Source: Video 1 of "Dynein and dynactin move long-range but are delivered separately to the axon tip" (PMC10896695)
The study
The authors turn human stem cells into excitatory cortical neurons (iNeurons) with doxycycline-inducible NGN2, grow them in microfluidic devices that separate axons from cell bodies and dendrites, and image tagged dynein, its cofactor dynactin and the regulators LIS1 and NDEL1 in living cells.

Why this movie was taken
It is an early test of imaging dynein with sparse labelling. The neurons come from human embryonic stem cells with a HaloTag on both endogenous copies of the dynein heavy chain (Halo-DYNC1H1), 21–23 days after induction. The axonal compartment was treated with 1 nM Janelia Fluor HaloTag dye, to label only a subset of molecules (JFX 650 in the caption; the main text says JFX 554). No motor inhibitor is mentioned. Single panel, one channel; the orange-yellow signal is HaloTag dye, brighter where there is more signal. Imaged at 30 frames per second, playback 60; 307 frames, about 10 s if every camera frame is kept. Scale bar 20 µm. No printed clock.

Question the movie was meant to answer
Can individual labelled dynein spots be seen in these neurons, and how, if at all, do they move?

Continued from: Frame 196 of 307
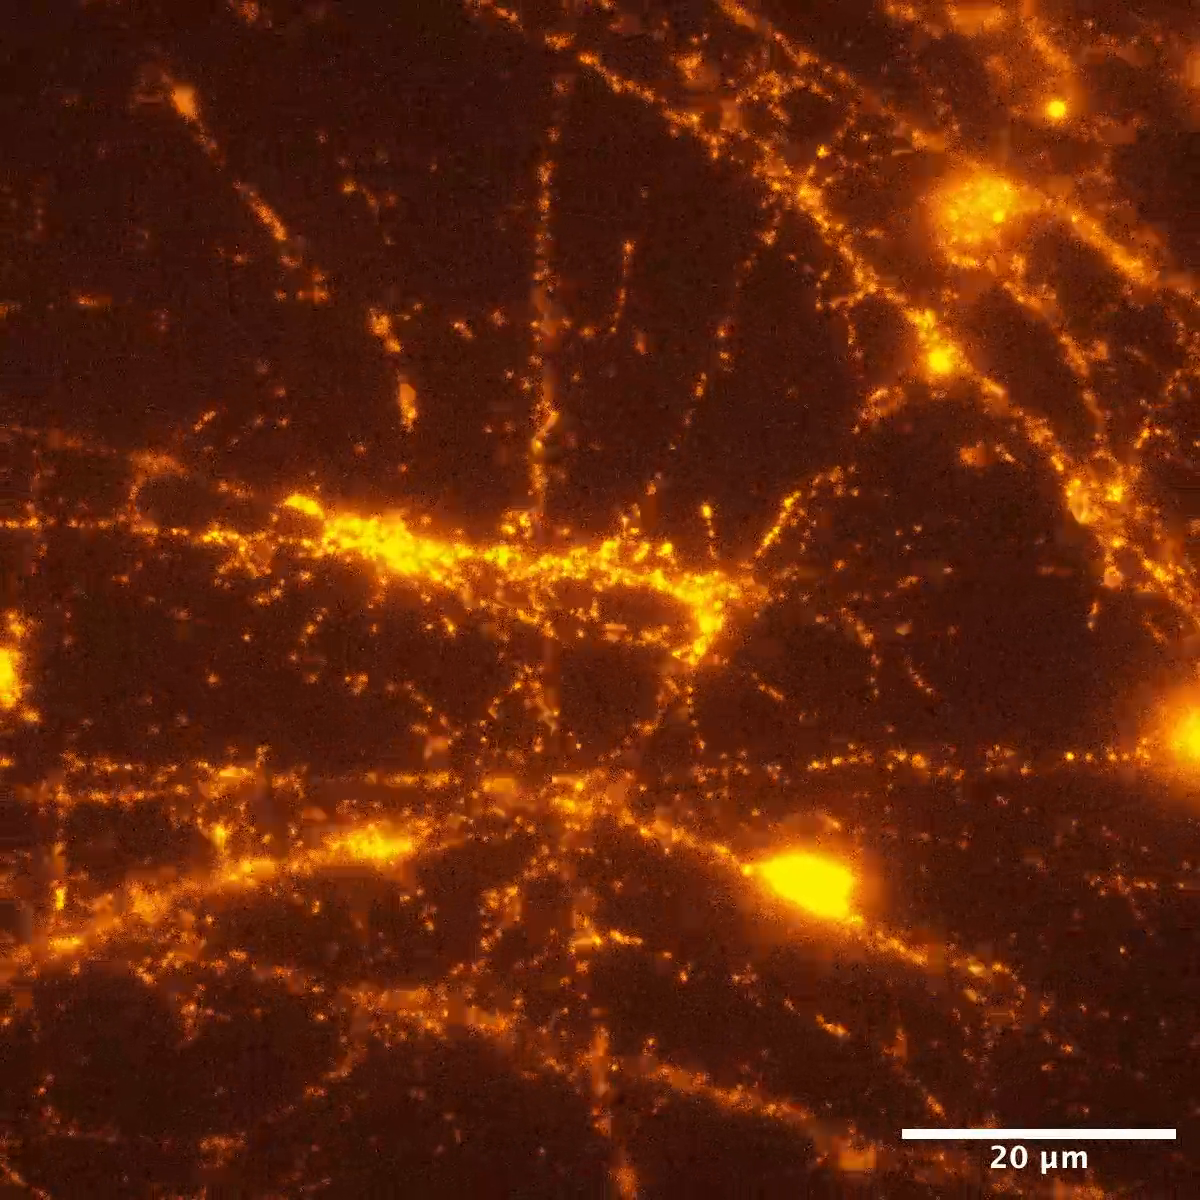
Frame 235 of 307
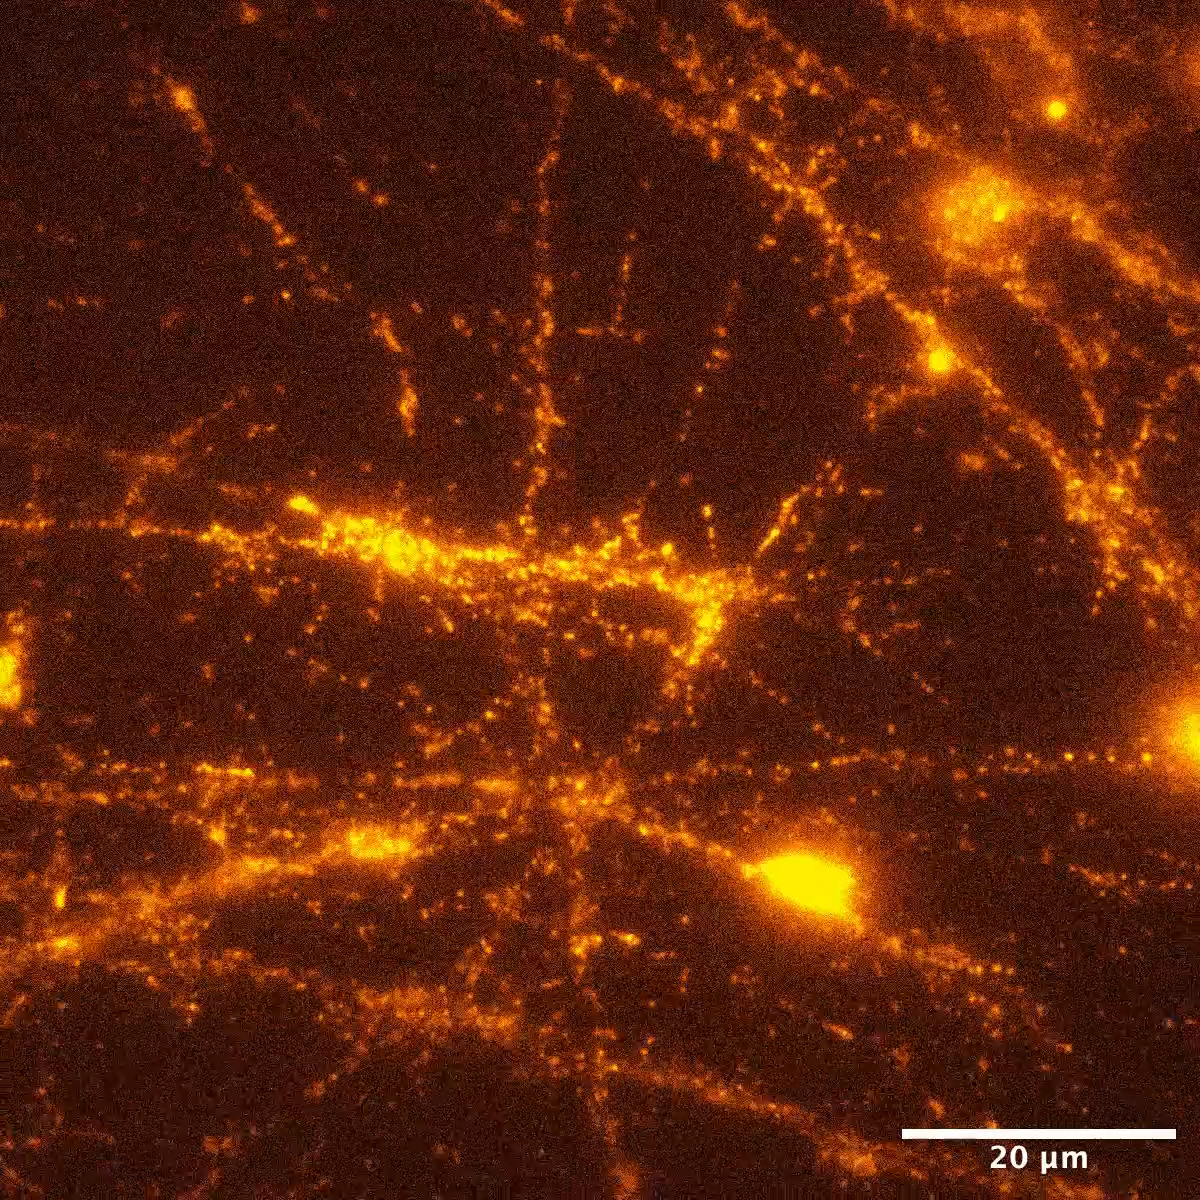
Dynein makes another clear excursion on the beaded neurite leading to the far-edge body. One spot breaks away from a bright midway cluster and moves about 1.6 µm away from the body in just over half a second. Near the body, the dynein seen moving outward earlier turns round, going back toward the body by most of a micrometre and then starting out again. Reversals of this kind fit diffusion, or a cargo pulled in turn by opposing motors, better than one motor walking steadily.

Docked dynein is unaffected: the brightest beads of that neurite, and one on the long neurite above the large bright body, hold their positions, now about 7.8 s after the first frame if every camera frame is kept. Other dynein on that long neurite keeps shifting over several micrometres too quickly and too close together to follow one spot.

Near the left-hand bundle, a row of puncta sharpens into a bar, but the amount of labelled dynein there hardly changes. Dyneins already present probably lined up or overlapped, so this is not an accumulation. Many separate puncta remain in view although the signal as a whole keeps falling.

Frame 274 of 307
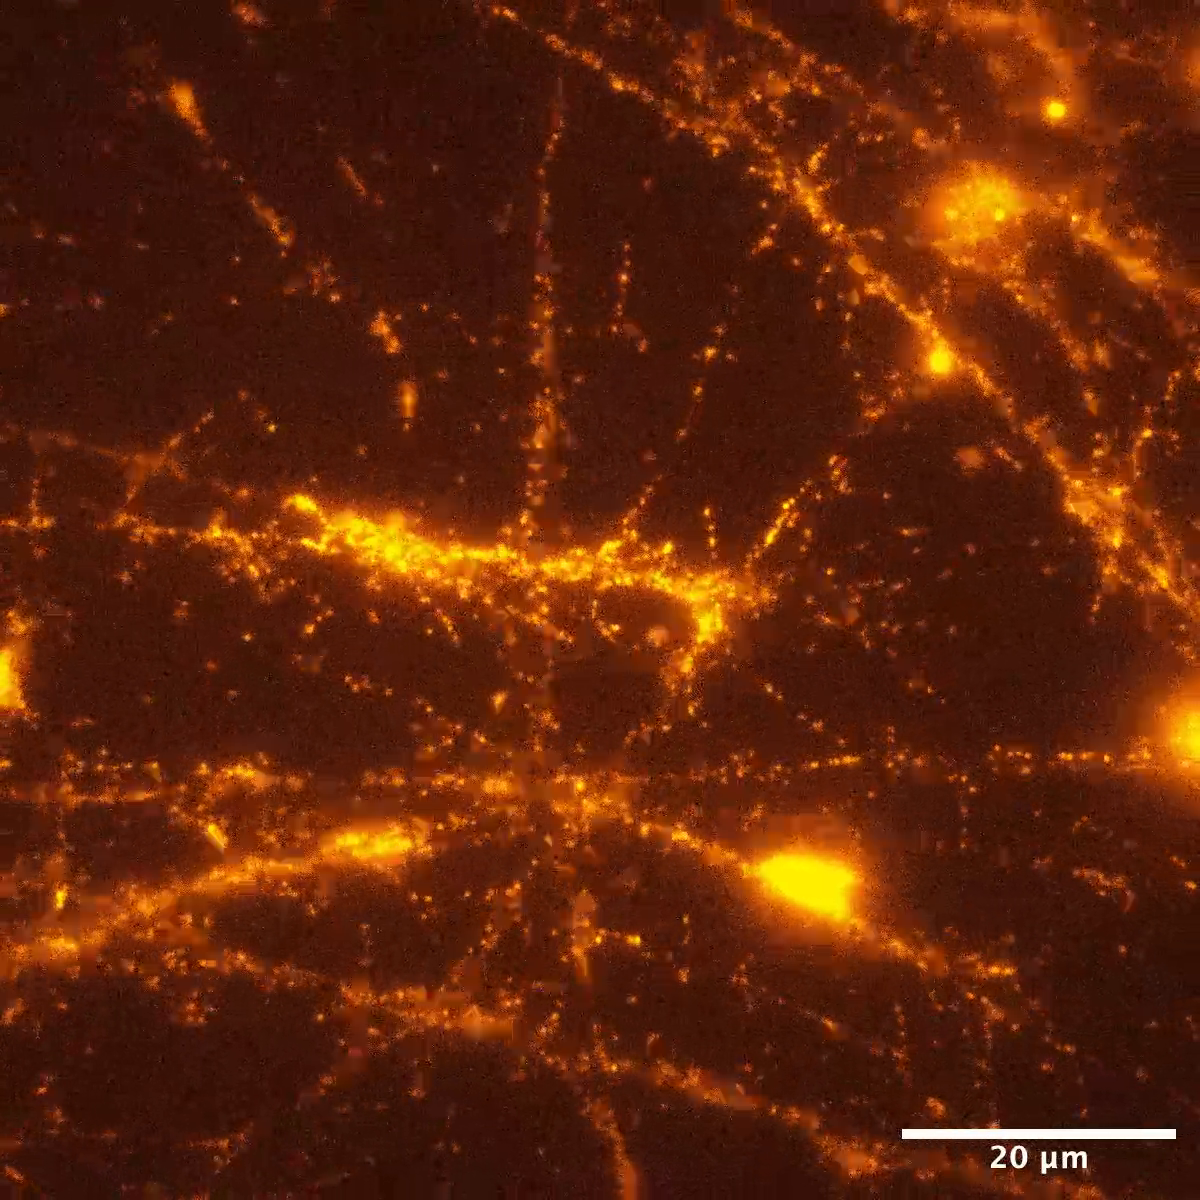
Mobile dyneins arrive at sites and stay. On the beaded neurite leading to the far-edge body, the spot that left the midway cluster travels a little farther from that body, stops, and then holds its place for about a second. Nearer the body, the dynein that had reversed moves outward by about a micrometre and also settles. Capture on a microtubule or a stationary cargo would explain both, and it shows how a string that looks stable can still be receiving new molecules.

On the long neurite above the large bright body, labelled dynein shifts more than 2 µm away from that body in about 0.4 s and then pauses. That is several times faster than a walking dynein, so it is probably diffusing, or two molecules have been taken for one. Farther along the beaded neurite, toward the central crossing, another spot begins a slower and steadier move away from the far-edge body.

The brightest beads remain fixed, now for about 9.1 s since the first frame if every camera frame is kept. Below the central crossing, the bar consists of a fixed spot and a neighbouring cluster whose dyneins shuffle within about 2 µm. The row near the left-hand bundle breaks up again without gaining or losing much dynein.

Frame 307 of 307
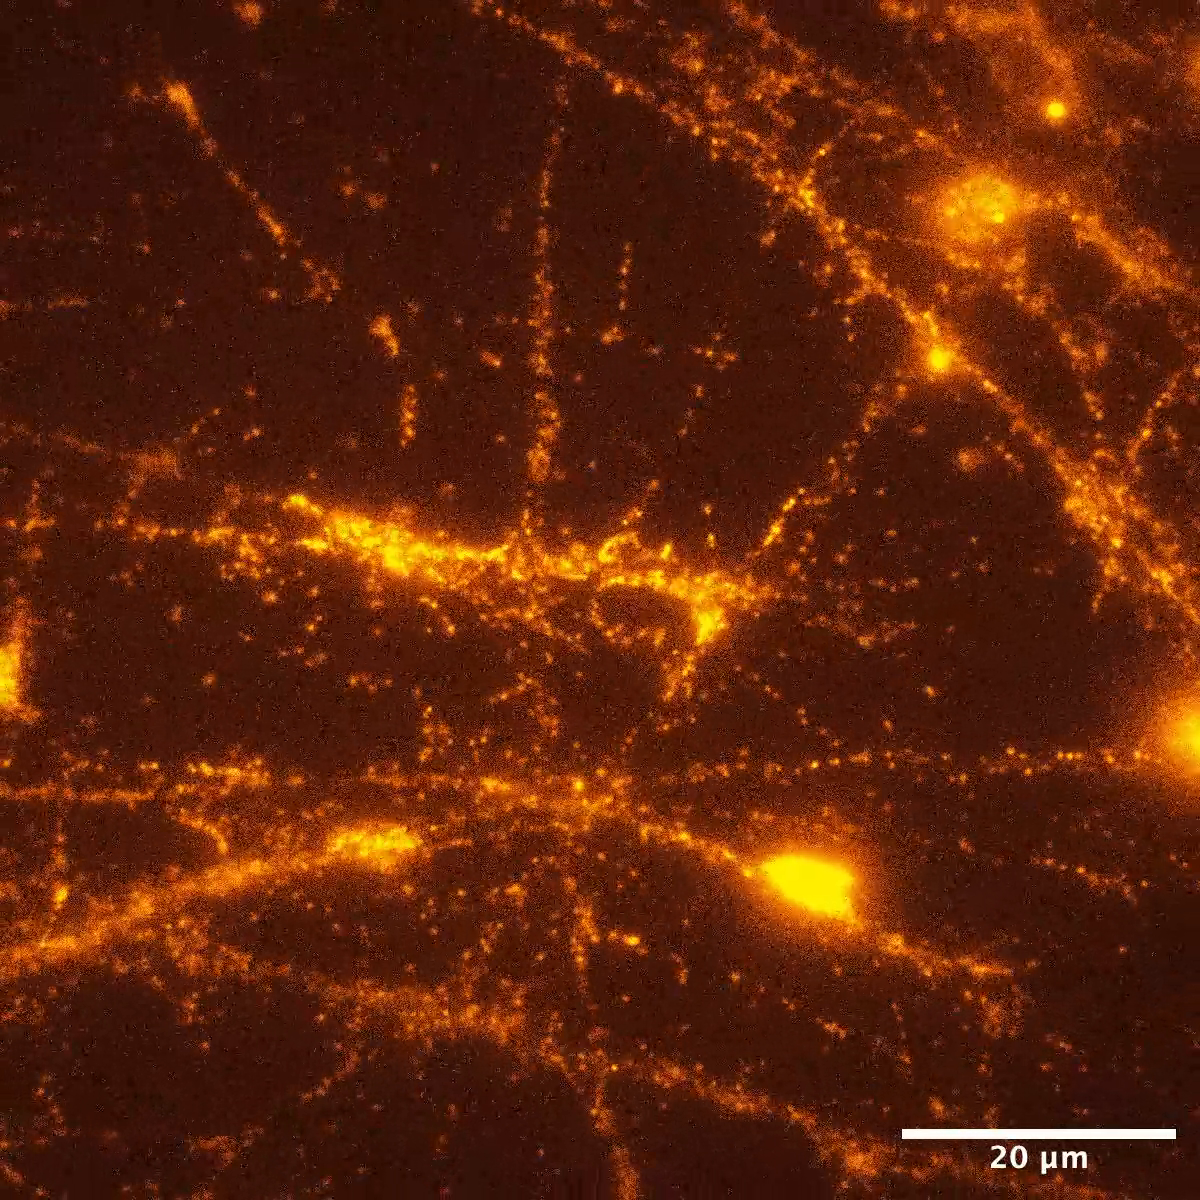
Dynein ends the movie as a mixed population, docked in some places and moving in others, after about 10 s if every camera frame is kept. The steadiest movement is on the beaded neurite leading to the far-edge body: a spot glides away from that body toward the central crossing, about 1 µm here in a second, and slows beside a site where another dynein sat. Its pace suits a motor or a carried cargo, yet it lasts only a second or so, and without the axon's polarity it could be retrograde or anterograde.

The process rising from the end of the large bright body keeps its filled-in, beaded stretch, still brighter than at the start despite bleaching, and a newly docked spot holds just beyond the old bright one. Dynein has therefore moved into and along this process; less smoothing only makes it clearer.

Below the central crossing the bar shortens mainly because its fixed end dims, probably by bleaching or release, while the other cluster persists. Several bright beads on the beaded neurite have stayed within a fraction of a micrometre throughout. No dynein makes a long, unidirectional run, but many molecules clearly move over micrometres.

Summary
Dynein is the axon's main motor toward microtubule minus ends, so active complexes should run toward the cell body, generally with dynactin and an adaptor. Dynein must also be delivered outward, so labelled heavy chain can be walking, riding, diffusing or held.

Over 307 frames, about 10 s if every camera frame is kept, labelled dynein formed two populations. Some beads stayed fixed to within a fraction of a micrometre from start to end, clearest on the beaded neurite leading to the far-edge body, probably bound to microtubules or stationary cargo. Between them, other dyneins wandered back and forth, made excursions of 1–3 µm in either direction, reversed and docked (frames 58–92, 147–171, 218–245, 258–300). On the process rising from the elongated body, dynein filled in next to the body from about frame 145. Signal fell steadily, most visibly in the elongated body, so bleaching is likely throughout.

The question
The movie answers this partly. Separate dynein spots are visible in thin neurites, but bundles and bodies are too crowded. They can be followed when every frame is used. Spots are either stationary or mobile, and the mobile ones mostly move irregularly, as expected for diffusion interrupted by capture. In HeLa cells about half of newly bound single dyneins stayed stationary, about 30% moved toward minus ends and about 20% toward plus ends, and binding lasted about 0.6 s [PMC10798859], so short motor runs could be mixed in here. The steadiest run (frames 260–298) covers about 1.7 µm at about 1.3 µm/s. No long run appears, and axon polarity is unmarked, so retrograde and anterograde cannot be assigned. In the study's companion movie of the same line with NEM, most spots hardly move over the same time: followed spots typically range over about 0.3 µm there and 0.7 µm here. The wandering is therefore not just localisation noise, though that field is sparser and not a matched control. A spot that vanishes at once (near frame 97) fits one dye bleaching or one complex leaving; nothing proves a spot is one dynein. Sparser labelling and longer, less bleaching recordings would be needed for long-range runs.

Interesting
1. Two dim spots about half a micrometre apart move side by side for about 1.5 µm in a fine process next to the beaded neurite (frames 28–57). They may share a cargo, or the process may shift. Movement is fairly sure, its cause is not. Co-image a vesicle marker and membrane.

2. The stretch of the rising process nearest the elongated body gains about a fifth in signal although the field bleaches. Dynein probably came from the nearby bright spot or out of the body. Redistribution is fairly sure, its source is not. Photoactivate dynein in the body or the spot and follow it.

3. Large labelled bodies lie among the neurites although the dye was added to the axonal compartment. The area of near-maximum signal falls by more than half in the elongated body and by about a third in the compact body near the central crossing, so both probably bleach and the compact one is simply brighter. They could be swellings, somata in the imaged area or dying cells storing dye. Test with nuclear, MAP2 and viability stains, plus untagged neurons given the same dye.

